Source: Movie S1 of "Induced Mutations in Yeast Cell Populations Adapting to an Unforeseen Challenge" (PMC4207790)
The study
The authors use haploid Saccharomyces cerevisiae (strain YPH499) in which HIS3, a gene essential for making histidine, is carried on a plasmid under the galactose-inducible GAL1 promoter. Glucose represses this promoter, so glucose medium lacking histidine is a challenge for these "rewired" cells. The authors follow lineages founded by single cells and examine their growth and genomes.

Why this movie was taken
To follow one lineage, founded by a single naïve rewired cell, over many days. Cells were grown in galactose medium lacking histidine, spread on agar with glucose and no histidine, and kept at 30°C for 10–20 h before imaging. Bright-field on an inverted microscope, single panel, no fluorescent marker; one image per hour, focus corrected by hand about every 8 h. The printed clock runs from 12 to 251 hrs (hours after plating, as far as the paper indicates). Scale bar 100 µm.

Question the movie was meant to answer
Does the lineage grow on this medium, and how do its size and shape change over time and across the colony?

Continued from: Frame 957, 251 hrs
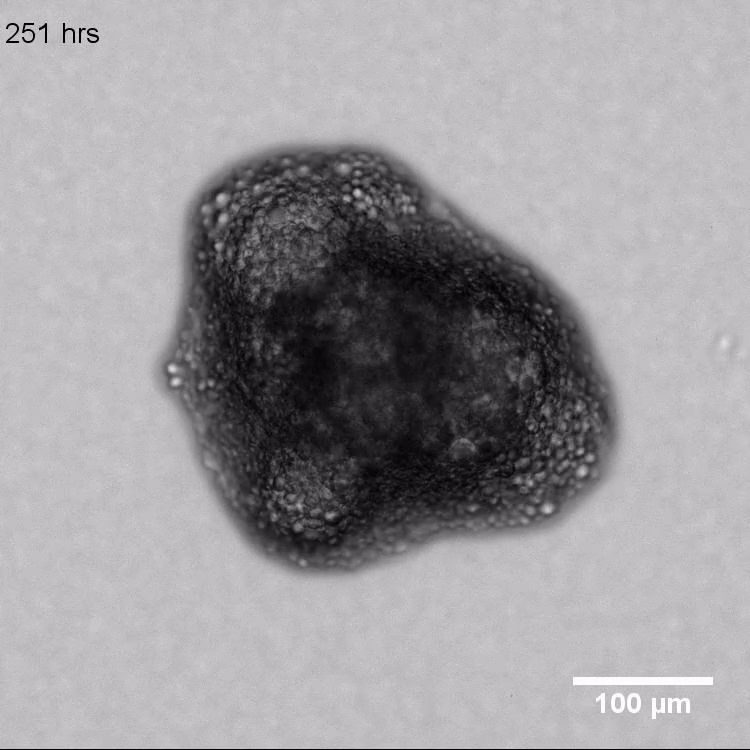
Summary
These yeast make histidine only when GAL1 drives plasmid HIS3, and glucose is known to repress that promoter. At 12 hrs the founder had produced about five or six cells. The lineage then grew to a round colony about 115 µm wide by 30 hrs, its footprint doubling every 3 h until 24 hrs. About eight doublings from the founder could still run on a large excess of inherited His3, because GAL transcripts rise up to 1000-fold in galactose (PMC7599190); leaky or partly restored expression and trace histidine are alternatives. Spread slowed steadily as cells piled up, from 180 µm at 43 hrs to about 260 µm at 87 hrs, then nearly stopped while many rim cells swelled. By 112–117 hrs a patch of small cells resumed division and kept growing for days, outward and upward, beside an almost static rim. A pointed tip and a later far-side projection managed only a few divisions before their cells swelled. A second lobe emerged from 208 hrs and a third raised crown by 237 hrs, and small cells reappeared in the tip. By 251 hrs the colony was a three-lobed mound about 300–320 µm across. Mutation, plasmid gain and stable derepression all remain possible causes.

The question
The movie answers this clearly for footprint and shape in this one lineage, but only partly for total growth, because stacked cells hide cell number and height. The lineage does grow on glucose without histidine, in three phases. It first expands nearly evenly as a disc, at a steadily falling edge speed (about 3.4 µm/h at 30 hrs, 2.2 by 40, 1.3 by 57). It then slows almost to a standstill, becoming angular (57–107 hrs). Finally, localized outgrowths make growth uneven: the first patch at 117–163 hrs, the opposite lobe at 208–223 hrs and three lobes at 251 hrs. The mechanism is not visible, and one lineage cannot show how typical this course is.

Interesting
First, vigorous recovery begins at separate sites and at different times, with sharp boundaries against arrested neighbours, while other sites make only a few divisions. This could mean independent, heritable switches of differing strength, or late expression of one earlier change. I am fairly sure of the local recoveries, but unsure of heritability or independence. In related work, cells with HIS3 under GAL control adapted to glucose rapidly and heritably in a sizeable fraction of the population (PMC3445480). Picking each lobe, replating after growth in galactose, sequencing and measuring plasmid copy number would test this.

Second, rim cells enlarge during the slowdown, often to 6–12 µm, while recovered cells are initially about 5 µm. Growth may continue when division fails, or vacuoles may swell. The enlargement is clear, its cause uncertain; other HIS3-rewired yeast became larger, with large vacuoles, when His3 was inhibited, and mostly shrank again after adapting (PMC3445480). A few bodies reach 15–25 µm, and two are lost abruptly, as in lysis. Live imaging with viability, vacuole and nuclear markers, with and without added histidine, would separate these.

Third, early growth fades although glucose later supports rapid local division. Dilution of inherited His3 would explain a temporary first supply, or local limits and crowding may slow most cells. I am moderately confident that glucose exhaustion is not the cause. A His3 fusion reporter, with histidine added at about 80 hrs, would test this.

